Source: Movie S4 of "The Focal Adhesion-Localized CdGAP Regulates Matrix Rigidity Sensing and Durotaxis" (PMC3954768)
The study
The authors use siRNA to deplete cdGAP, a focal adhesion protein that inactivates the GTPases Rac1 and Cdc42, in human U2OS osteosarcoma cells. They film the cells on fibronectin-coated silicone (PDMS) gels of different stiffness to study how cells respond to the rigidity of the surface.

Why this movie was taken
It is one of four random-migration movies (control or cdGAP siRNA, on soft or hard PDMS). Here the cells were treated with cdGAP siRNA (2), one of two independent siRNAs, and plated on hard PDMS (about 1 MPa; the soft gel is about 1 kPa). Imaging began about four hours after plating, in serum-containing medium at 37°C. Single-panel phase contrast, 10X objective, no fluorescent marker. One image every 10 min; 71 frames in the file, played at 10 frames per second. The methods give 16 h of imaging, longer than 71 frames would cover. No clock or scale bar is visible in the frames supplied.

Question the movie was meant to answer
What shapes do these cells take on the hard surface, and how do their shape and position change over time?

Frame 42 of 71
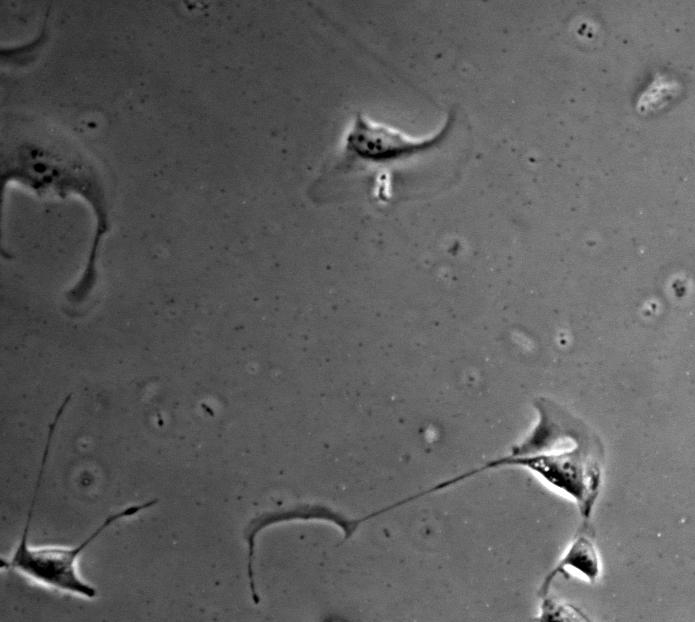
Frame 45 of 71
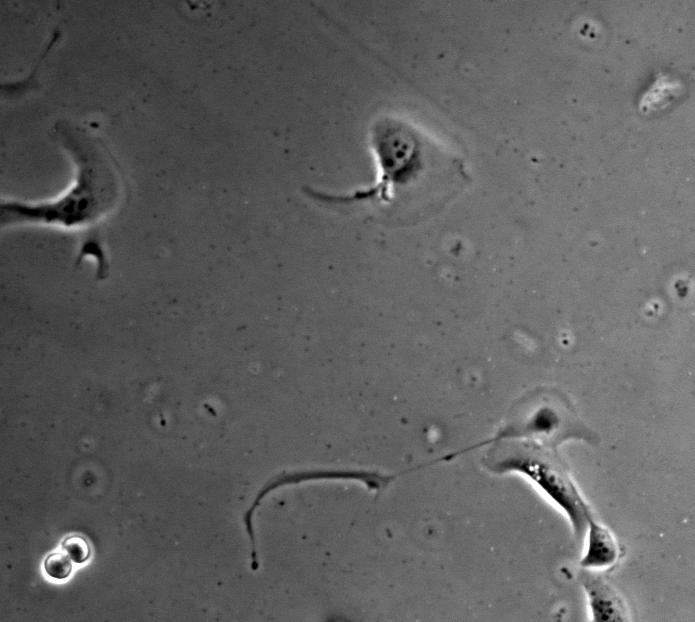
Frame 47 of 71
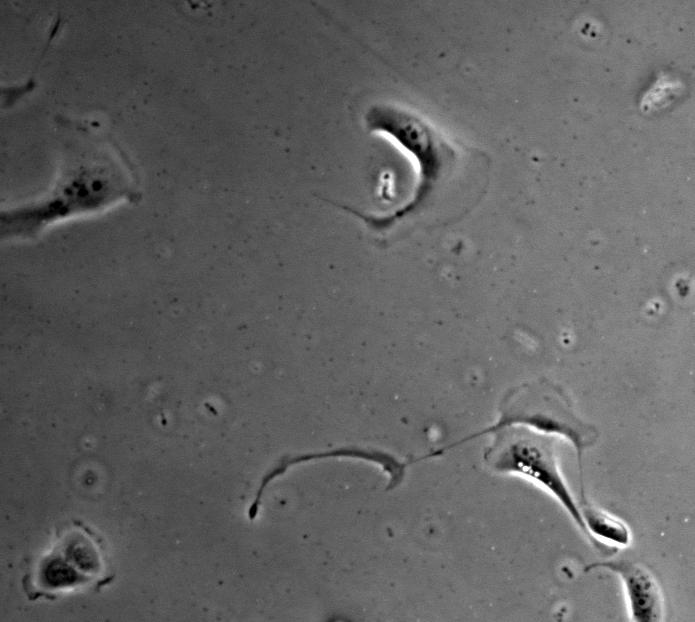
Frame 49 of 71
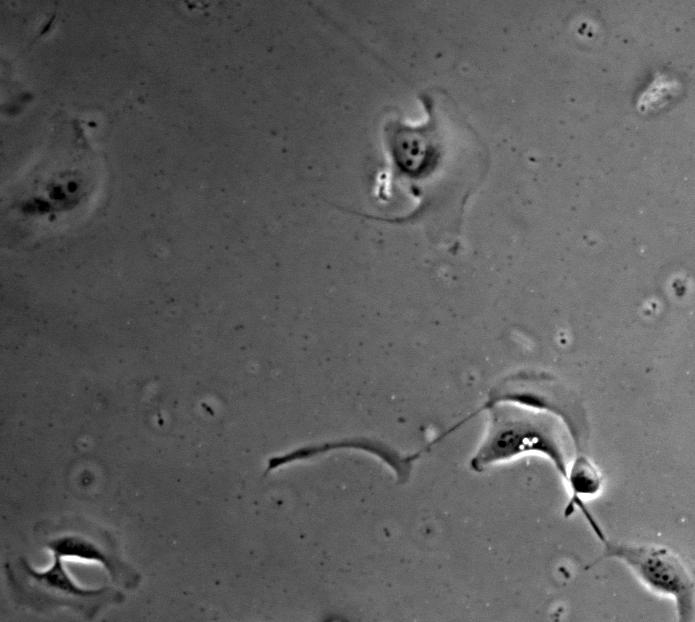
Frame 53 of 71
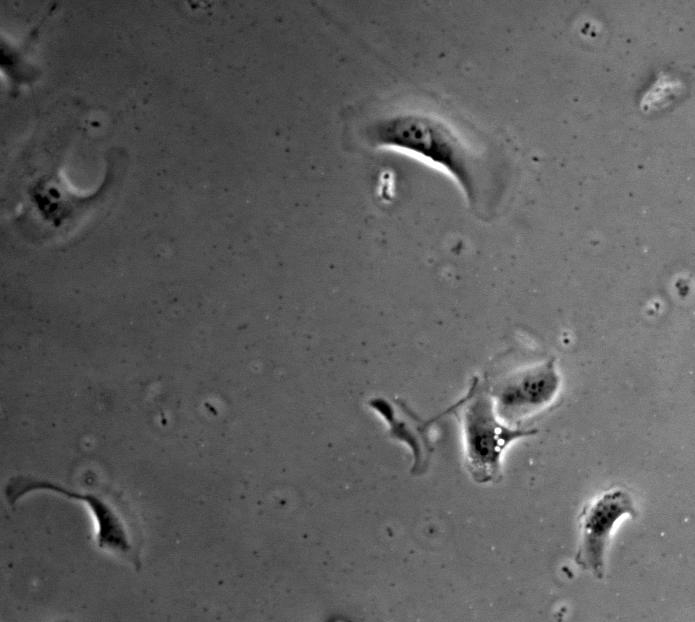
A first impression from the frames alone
A tail piece with no evident nucleus stays a polarized crescent and moves for hours. Frames: the far end of a tail comes into view without a thick body, broadens into a crescent, withdraws its far tip (47-51), fans a thin sheet (55-56), and leaves lamella-first at frames 65-71. It never rounds up like a simple retracting tail. Knowledge: cell fragments lacking a nucleus can polarize and crawl. Inference: a migrating cell may have produced a nearly autonomous motile domain without surgery. A thread is present for most of the time, so pull from the thread or cytoplasm supplied through it could account for some of the motion.

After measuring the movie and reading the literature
Nucleus-free tail piece crawls on its leash
The far end of one stretched cancer cell's tail, with no visible nucleus, keeps a crawling front of its own and moves sideways to the thread that ties it to the cells, but it was never seen free of that thread, so independence is not shown.

What is missing comes first. The tail piece was not seen free of its thread, no DNA label exists, and its identity is lost at frames 56-64, where it overlaps nucleated cell A. The natural cutting test, tails that break, gave no crawling in 2 of 2 cases, both in control cells (S2; S1).

What is seen is one piece. A cdGAP-depleted U2OS cell (B) is drawn out until its body, an arched middle and a distant tail are joined only by threads. At 41-45 the tail end is a flat crescent with a pale fringe on its convex side. After correction for frame jitter it rises 53-56 px in 40 min, about half along the thread and half sideways. It also bows 50-56 px off the line between far tip and thread. A strip pulled only from its end should straighten, so I infer local protrusion. The thread's far end also rises, so pull may help. At 48-51 motion is almost wholly along the thread while the far tip lets go; contraction or pull is enough there. At 55-57 a thin sheet fans out as the piece reaches the other cells.

A crescent of similar area then separates at 65-71, lamella first. My first version said every step went away from the anchor. Registration shows jitter of up to 7 px per frame, and the corrected count is 5 of 6, with the last near zero. In the three steps where the thread is visible, one is clearly away, one slightly, one neutral; the motion is mainly sideways. It is not being reeled in, but it is not clearly hauling against its leash either. Whether this is B's piece, a merger or A's own lamella is undecided.

Repeats are few: one other cell in this movie and one in S10, also cdGAP siRNA, so 1 of 5 other movies. None was seen in sampled S1, S2, S3 or S9. S3 is a knock-down too, so I make no claim about cdGAP.

All paper figures were opened. None plots tail pieces, and the passages read mention only exaggerated, rapidly changing crescents. Spontaneous splitting of migrating cells into crawling nucleus-free pieces is already published in dendritic cells, and migration without a nucleus is established. Only the setting is new: an adherent, tethered U2OS tail. Deciding tests are DNA plus membrane labels and laser cutting of the thread.

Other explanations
1. Passive pull or retraction alone: fits 48-51, and could supply half of the motion at 41-45 because the thread's far end also moves up (about 26 px at 41-45). It does not explain the 50-56 px bow or the convex lamella, nor no approach at 68-71. As sole cause about 10%.
2. Two different objects: B's tail piece is absorbed at 56-58 and the later crescent is A's lamella and tail. The ring at 60-62 supports it; similar area is weakly against. About 50%, compatible with the main explanation.
3. Truly autonomous anucleate fragment: about 8%. The cutting test cannot be run. The natural test came out against it: 2 of 2 severed tails did not crawl (S2 rounded within about 20 min; S1 shrank and stayed), but these were thin tails of control cells.
4. Small complete cell with a hidden nucleus: about 5%. Mean width (minor axis) is 19-23 px at 53-55 and 66-70, with no nucleoli. A micronucleus is not excluded.
5. Stage jitter or spliced frames: jitter is real and up to 7 px per frame; after correction net motion remains. No repeats.

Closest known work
Nearest opened: PMC7265309 (Kopf 2020, passages opened). Dendritic cells with competing protrusions rupture into 'motile pieces'; over 25% of Lfc-/- cells auto-fragment into 'migratory cytoplasts'. Same: competing fronts of one cell produce crawling pieces without surgery. Differs: leukocytes in channels or gels, microtubule/Lfc defect, full rupture. What is left as new here: only the adherent U2OS, cdGAP-depleted, thread-tethered setting.
PMC7500557 (passages opened): says the nucleus might be dispensable for polarization and 1D/2D migration, citing Graham 2018 and Goldman 1973 (not opened). Differs: artificial enucleation.
Abstracts only: PMC5206284 (model of lamellipodial fragments), PMC2645504 (model of cytofission), PMC13419584 (motile neutrophil cytoplasts).
Source paper PMC3954768: opened, does not report it. 8 searches found no report in U2OS or cdGAP-depleted cells.

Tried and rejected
First claim that all six steps at 65-71 go away from the anchor, with drift of only 2 px: withdrawn after per-frame registration. Claim that sideways motion matched or beat motion along the thread in 2 of 4 intervals at 41-45: narrowed to 1 of 4. First segmentation dropped part of the far tip at 43-45 and was cropped by the image edge at 39-40; a check repeats it at three thresholds with all parts included, still in hand-drawn windows. Thread ends, far tip and bow were read by eye; at 65-67 no thread is visible and the 'anchor' is the contact point with A. Knock-down specificity: not claimed, no census, and S3 showed none. No scale bar, so speeds stay in pixels. Cutting, DNA label and photobleaching cannot be run on this movie.

